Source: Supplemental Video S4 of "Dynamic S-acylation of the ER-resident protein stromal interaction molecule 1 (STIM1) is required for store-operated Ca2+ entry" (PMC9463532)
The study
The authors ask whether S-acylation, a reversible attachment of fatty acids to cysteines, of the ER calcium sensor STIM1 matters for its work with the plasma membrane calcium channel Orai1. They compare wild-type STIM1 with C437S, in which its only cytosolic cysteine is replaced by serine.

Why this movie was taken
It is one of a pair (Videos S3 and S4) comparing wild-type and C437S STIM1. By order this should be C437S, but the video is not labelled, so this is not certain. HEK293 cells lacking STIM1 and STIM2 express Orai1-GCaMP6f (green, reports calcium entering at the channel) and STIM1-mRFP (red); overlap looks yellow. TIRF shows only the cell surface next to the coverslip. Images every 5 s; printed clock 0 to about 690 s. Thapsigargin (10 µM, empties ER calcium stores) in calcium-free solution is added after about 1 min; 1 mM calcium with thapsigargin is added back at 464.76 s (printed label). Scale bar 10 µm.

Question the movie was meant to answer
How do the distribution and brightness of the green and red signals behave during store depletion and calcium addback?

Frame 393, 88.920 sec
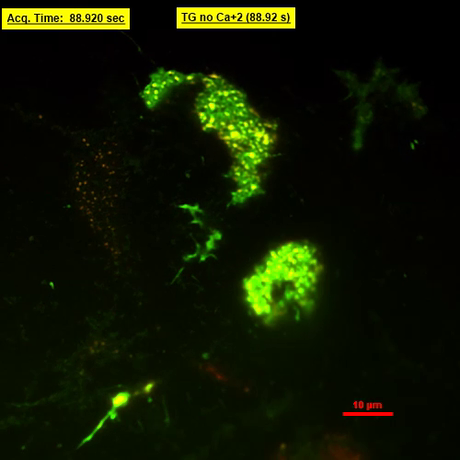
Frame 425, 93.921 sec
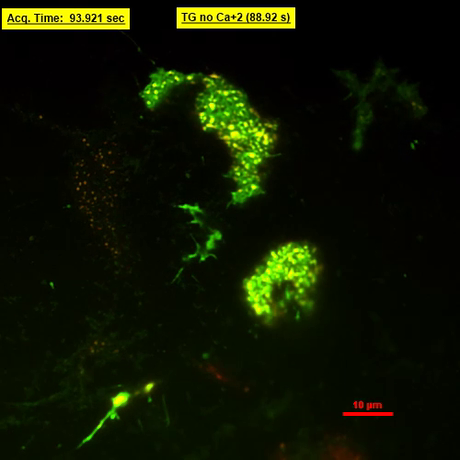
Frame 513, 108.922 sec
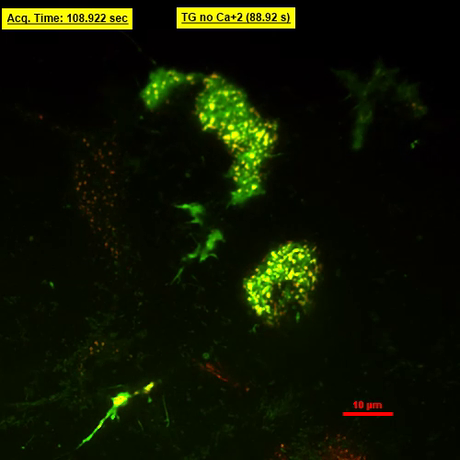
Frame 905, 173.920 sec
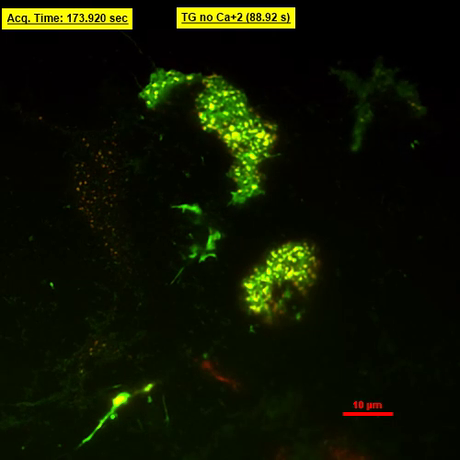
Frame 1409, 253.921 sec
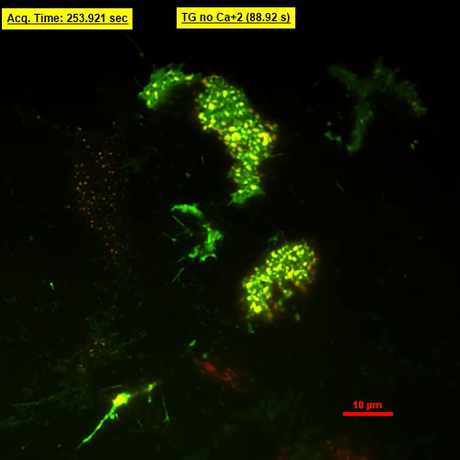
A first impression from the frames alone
STIM1 gathers as an expanding mesh rather than discrete puncta, and this site then gives a strong calcium response. Frames: a short STIM1-mRFP streak widens over several minutes of depletion into a mesh of strands and spots, with little Orai1-GCaMP6f. At addback GCaMP6f rises over the existing mesh while STIM1 stays level, then recedes. Established knowledge: gating depends on the STIM1:Orai1 ratio, and excess Orai1 can reduce current. Inference: high local STIM1 per channel may make this site efficient, whereas Orai1-rich footprints are under-gated. The growth could also be ER following a spreading cell, with no store-dependent recruitment; dim GCaMP6f also makes proportional gains look larger.

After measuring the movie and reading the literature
Calcium sensor patch grows; its response is ordinary
In one small cell footprint carrying a mutant calcium sensor, the sensor widened from a thin streak into a mesh while stores emptied, but the calcium signal when calcium returned was a modest rise above a near-zero baseline, and one movie cannot show that a high sensor-to-channel ratio caused it.

The decisive tests are missing: no run without thapsigargin, no ER marker, no calcium-insensitive channel tag, one footprint. Cause is therefore untested.

What is seen is real. Below the bright notched cell, a STIM1 streak of about 6 µm2 widens to about 44 µm2 by 450 s; its long axis soon holds near 10.5 µm while its width more than doubles. It becomes strands and a loop with some spots. Red in a punctate cell stays flat, so gain or focus is not the cause. A slight rise precedes drug, and no frames cover 56-89 s, so onset is not exactly fixed. At addback green goes from 10.05±0.29 to 21.4 while red barely moves, then declines. The frames are blurred at first, but green persists after refocus.

'Strong' does not hold. The mesh gains 11 grey levels, the bright cell 31, four wild-type regions 27-81. Its relative gain, +94%, is the largest of eight regions here, but the baseline is tiny and partly tracks red (r 0.986). Depending on how much red is subtracted, the peak is 1.1-1.35 times the first frames or 1.6-1.9 times the later pre-drug level. The paper reports C437S recovering on average to the level before calcium removal; this site is at or modestly above that, as are other growing or dim footprints.

The ratio idea is unsupported, not disproved. For it: four of four wild-type regions rank by ratio, and block correlations are positive. Against it: in this movie eight regions give a rank correlation near 0.2; ratio 1.70 gains 4%; a patch with weak STIM1 gains 58%; within the mesh gain is lower where STIM1 is brighter (rho -0.50), though STIM1 also moves there. Green mixes calcium with channel amount, so no true ratio can be read.

Growth could be recruitment: STIM1 enlarges surface ER clusters after thapsigargin (PMC4406124). It could also be shape change: two of four green footprints enlarge too, but one is flat and one shrinks. The strand form has precedent in C437S cells without Orai (Supplemental Fig. 5). No expanding mesh appears in the other three movies.

Figure 4A and Supplemental Fig. 4 show this field labelled C437S, patch included; its wild-type partner is file mmc2.

Verdict: a real, single, ordinary footprint; what remains new is only its time course.

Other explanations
1) High STIM1 per Orai1 makes the site efficient: about 8%, inferred from n=1 site.
For: the mesh has the highest red/green (2.75) and highest relative gain (+94%) of 8 regions. In WT, all 4 of 4 regions rank by ratio (1.05/+138%, 0.88/+109%, 0.46/+71%, 0.43/+46%). Block dG/G against R/G: rho 0.36 here, 0.50 in WT; block dG against R: 0.39 and 0.62. These share G, blocks are not independent, and Ca-sensitive green cannot give the real ratio.
Against: over the 8 regions of this movie the rank correlation, worked by hand from a check, is only about 0.2. The next-highest ratio (left, 1.70) gains +4%. The bottom cell (0.68) gains 30.8 levels and more per unit red (0.50 against 0.34). The lower patch (weak STIM1, ratio about 0.55) gains +58%. Within the mesh, dG falls with STIM1 (rho -0.50, smoothed non-independent pixels), though it also falls with starting green (-0.46); left half +7.3, right half +14.0, while red fell on the left (45.9 to 42.3) and rose on the right (32.6 to 39.1), so moving STIM1 may explain part.
2) Relative gain inflated by a dim baseline and red-to-green display bleed: 75% for 'strong'. Against: the flat scale bar shows about 2% green, and no universal bleed value was found; co-arriving Orai1 fits too.
3) Focus artefact alone: 5%. Addback frames are blurred, but green persists after refocus with level red.
4) Spreading or settling alone, no store dependence: 25%; not excludable (overlaps with the best explanation).
5) C437S-specific failure to form puncta: possible, untestable here; large cells in this movie do show bright spots.

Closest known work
Nearest: PMC9463532 (source, opened): same field, average recovery to resting level, strand-like C437S STIM1 without Orai (Supplemental Fig. 5). Left over: the time course of one widening mesh with a weak addback signal.
PMC4406124 (opened, passages): STIM1 in Stim1/2 DKO fibroblasts enlarges TIRF clusters and expands cortical ER cisternae after thapsigargin. Same: surface STIM1 area grows after depletion. Different: WT STIM1, clusters and EM cisternae over many cells, no C437S mesh.
PMC7958290 (opened, passages): STIM1 and Orai1 amounts matter and overexpression perturbs junctions; endogenous STIM1 accumulation is complete by about 4 min, growth here continues to about 6 min or more. It cites Hoover & Lewis 2011 on stoichiometry (not opened; not found in search).
PMC6408583 (opened, passages): 230-280 nm STIM1 rings with E-Syt1, far smaller than the loop here.
PMC4785603 (opening of abstract only): STIM1-competent junctions redistribute in migrating cells.

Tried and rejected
Repeated frames: 132 distinct acquisitions isolated first. Global focus, gain or bleaching as cause of red growth: rejected by flat red in the left punctate cell. Focus as sole cause of the green rise: rejected by persistence after refocus. Saturation: none in the mesh, 3-8% of pixels in bright cells, so their gain is underestimated. A fixed 25% bleed: not established (scale bar about 2%, pixel slope 0.157), hence a 0.15-0.25 range. Ratio hypothesis: fails among this movie's 8 regions and inside the mesh, but the 4 WT regions and block correlations run with it; confounded, not disproved. Recovery equal to rest: not exact, since peak exceeds the later pre-TG level 1.6-1.9 times; the fixed mask is drawn on the late shape, which favours gain in any growing footprint (also notched 25.1 to 71.0, upper-right 10.5 to 30.3, lower 6.9 to 15.0, pre-TG to peak). A check whole-ROI numbers superseded by masks. E-Syt1-like rings: wrong scale.

